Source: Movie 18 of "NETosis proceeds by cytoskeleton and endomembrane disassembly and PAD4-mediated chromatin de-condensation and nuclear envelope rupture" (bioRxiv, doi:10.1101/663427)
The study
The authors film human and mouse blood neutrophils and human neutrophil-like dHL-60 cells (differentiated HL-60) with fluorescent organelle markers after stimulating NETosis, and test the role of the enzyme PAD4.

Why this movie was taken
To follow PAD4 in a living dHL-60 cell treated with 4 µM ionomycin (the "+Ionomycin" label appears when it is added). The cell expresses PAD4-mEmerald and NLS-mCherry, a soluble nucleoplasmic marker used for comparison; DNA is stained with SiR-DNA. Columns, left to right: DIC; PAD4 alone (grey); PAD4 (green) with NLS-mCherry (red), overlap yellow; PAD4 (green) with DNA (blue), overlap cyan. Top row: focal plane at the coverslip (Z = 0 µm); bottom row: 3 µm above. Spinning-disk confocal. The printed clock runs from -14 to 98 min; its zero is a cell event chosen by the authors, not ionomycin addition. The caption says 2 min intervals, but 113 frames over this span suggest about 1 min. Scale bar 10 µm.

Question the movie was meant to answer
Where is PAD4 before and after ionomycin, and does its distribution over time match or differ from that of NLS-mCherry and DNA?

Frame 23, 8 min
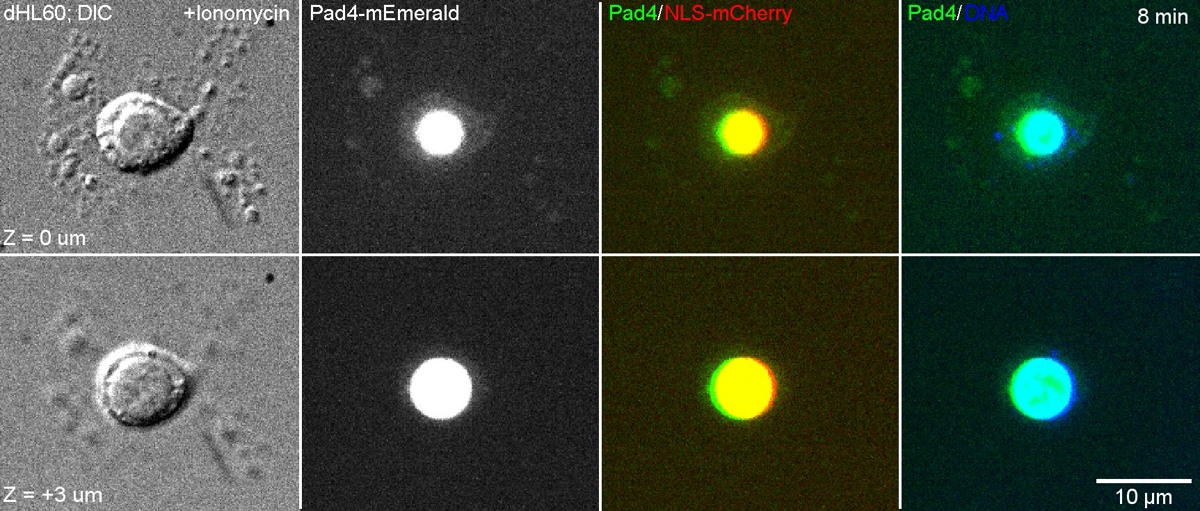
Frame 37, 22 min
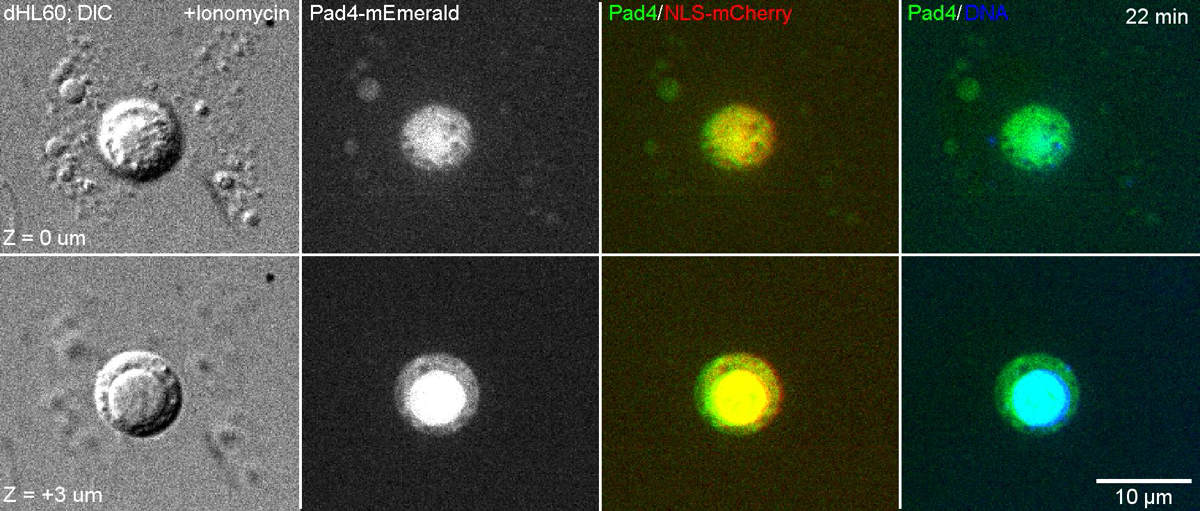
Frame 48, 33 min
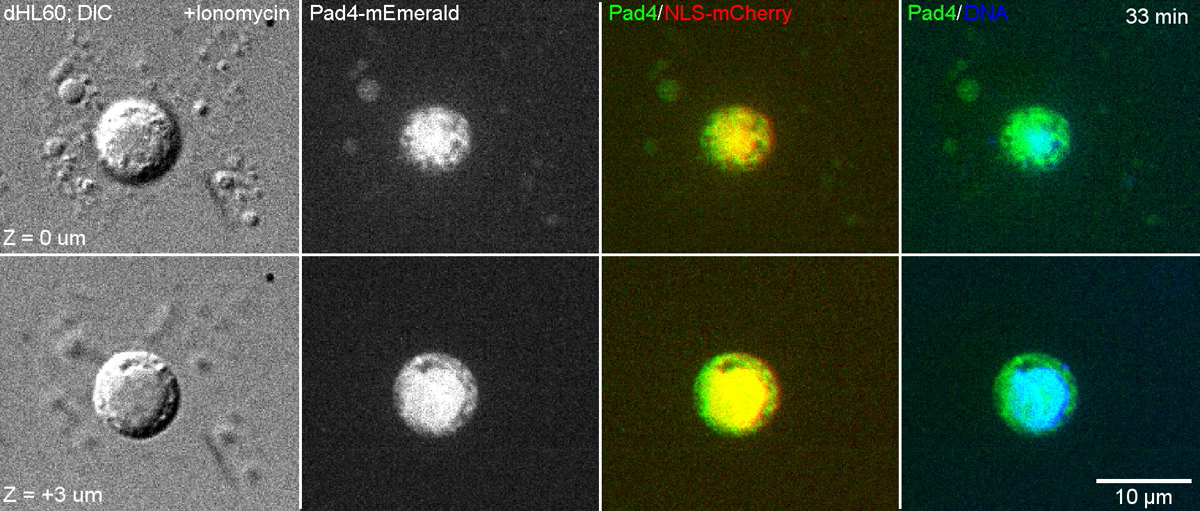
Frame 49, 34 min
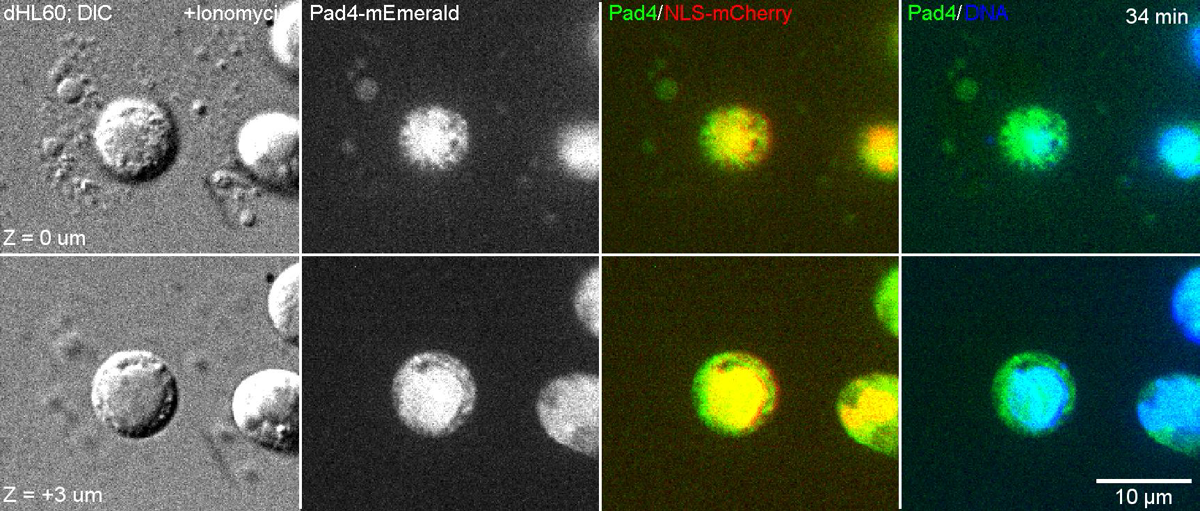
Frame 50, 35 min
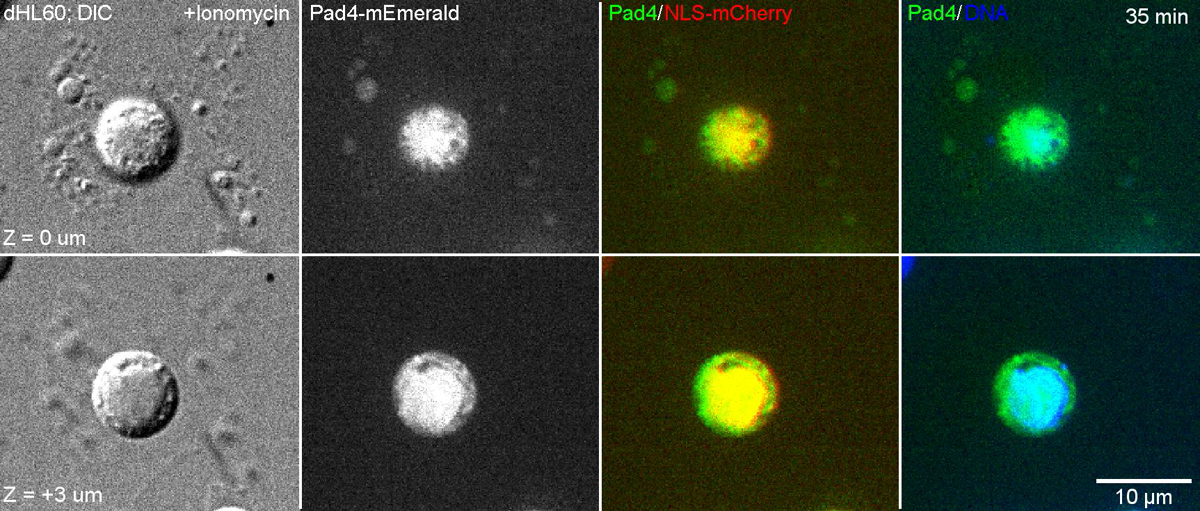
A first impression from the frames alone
Nuclear proteins leak gradually, NLS-mCherry before PAD4, about 10 min before the nucleus swells. Frames: NLS-mCherry rises in the cytoplasm from about 13 min and levels off by about 17 min. PAD4 follows at 14-15 min and still climbs at 22 min, while DNA stays compact and does not swell until about 25 min. Knowledge: nuclear pores restrict proteins by size, and PAD4-mEmerald is much larger than NLS-mCherry. Inference: the barrier becomes selectively permeable first and fails mechanically later, so PAD4 has cytoplasmic access before any large envelope rupture. Failed import and PAD4 binding in the nucleus are alternatives.

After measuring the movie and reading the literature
Small nuclear protein leaks before PAD4, one cell
In the one cell that could be tested, a small nuclear reporter protein entered the cytoplasm about three minutes before the larger enzyme PAD4, and both did so before DNA left the nucleus; why PAD4 was later is untested.

The tests that would establish the proposed cause could not be run. No movie contains inert proteins of graded size, a pore marker, or an envelope marker beside a soluble reporter, and only one cell carries both NLS-mCherry and PAD4. What follows is therefore an order in 1 of 1 testable cell, with an unproven mechanism.

After ionomycin this cell sheds membrane and rounds up around a compact nucleus. In the cytoplasm above the nucleus, NLS-mCherry reaches half of its rise at about 13.7 min and levels off by about 17 min. PAD4 reaches half at about 17-18 min and is still rising at 22 min. The lag, 2.3-4.3 min, holds in both planes, at six radii and with deliberate misalignment. Separate onsets are less secure: PAD4 creeps up slightly before 13 min, and some of its 10% crossings fall within about a minute of NLS. DNA enters the region only from 25 min. The first reader's swelling is better called DNA release, because DNA area merely returns to its earlier value.

The source paper already reports that PAD4 and NLS leak before rupture, by nuclear membrane permeabilization. It calls the start simultaneous. Its Figure 6E and F, from this same cell, nevertheless draw NLS leaving the nucleus and entering the cytosol first. The part left as new is that reading of a published plot.

Why PAD4 lags is open. A partly open barrier favouring the smaller protein is my preferred inference. At 77-78 min, when the plasma membrane opens, most PAD4 drops in the same frame as NLS, so it is not slow by nature at that stage. Three measurements pull the other way. Some PAD4 stays in the nucleus with a slower tail, as binding would predict. Most NLS remains nuclear long after the leak, as continuing import or retention would predict. And in Movie 20, the 1 of 1 PAD4-rescued cell released PAD4 in a single step within 2 min, about 8-10 min before its DNA expanded. That supports leak before DNA, now 2 of 2 cells, but not gradual leak as a rule. A small lamina or envelope hole also remains possible.

The nearest tested precedent is the oocyte, where leaky pores pass small dextrans before rupture passes large ones. I found no report of ordered nuclear leak in NETosis, within a limited search. Verdict: real lag in one cell, mostly published biology, selectivity unproven.

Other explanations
1. One opening, PAD4 held back by nuclear binding (30%). For: residual PAD4 and filaments after NLS is gone. Against: prompt loss of most PAD4 at 78 min. Not testable here.
2. Changed import/leak balance after Ca2+, Ran or ATP effects (20%). For: NLS plateaus while most of it remains nuclear. Against: does not by itself give PAD4-mEmerald a route out. Not testable here.
3. Small envelope or lamina hole instead of pores (inside the 45%). Movie 7: lamin and Lap2b ring looks closed until about 16-18 min, in another cell with no soluble reporter. Mean lamin B1 rupture 21 +/- 20 min, Lap2b 32 +/- 24, so a hole at 13 min is possible.
4. Halo, saturation, registration or focus artefact (5%). Against: both planes, 6 radii, misalignment test, authors' unsaturated-looking curves.

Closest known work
Nearest: the source preprint 10.1101/663427 (opened). Same cell, same leak before rupture, lag visible in Fig 6E,F. Left as new: only the recognition that the order is NLS then PAD4, against the text's 'simultaneously', n = 1 cell. Its PNAS version PMC7132277 could not be opened.
PMC7028370 (opened): starfish oocyte; leaky pores pass 25 kDa and hold back 160 kDa dextran, then sudden rupture. Same two-phase logic; there size selectivity was tested with inert probes, here it was not.
PMC7184752 (opened): apoptosis review; leakiness before breakdown, including 104 kDa 4xCherry entry. Not NETosis.
PMC6817590 (opened): ionophore-treated neutrophils, PAD4 plus calpain break lamin B1; a possible mechanism, no leak order in passages read.
PMC4421796, PMC8899566: abstracts only.

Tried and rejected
Misregistration: real (5.6 px), corrected, +/-3 px errors do not remove the lag. Saturation: cytosol mostly unsaturated. Focus: jumps at 13 and 25 min alter DNA area, yet both planes agree on the lag. Duplicate frames: none. Sustained nuclear swelling at 25 min: rejected. PAD4-C645A in Movie 20 shows only a small cytosolic rise at about 10-22 min: 1 cell, no NLS, no claim. Searches returned no paper on ordered nuclear leak in NETosis, but cover only titles and abstracts of open papers.

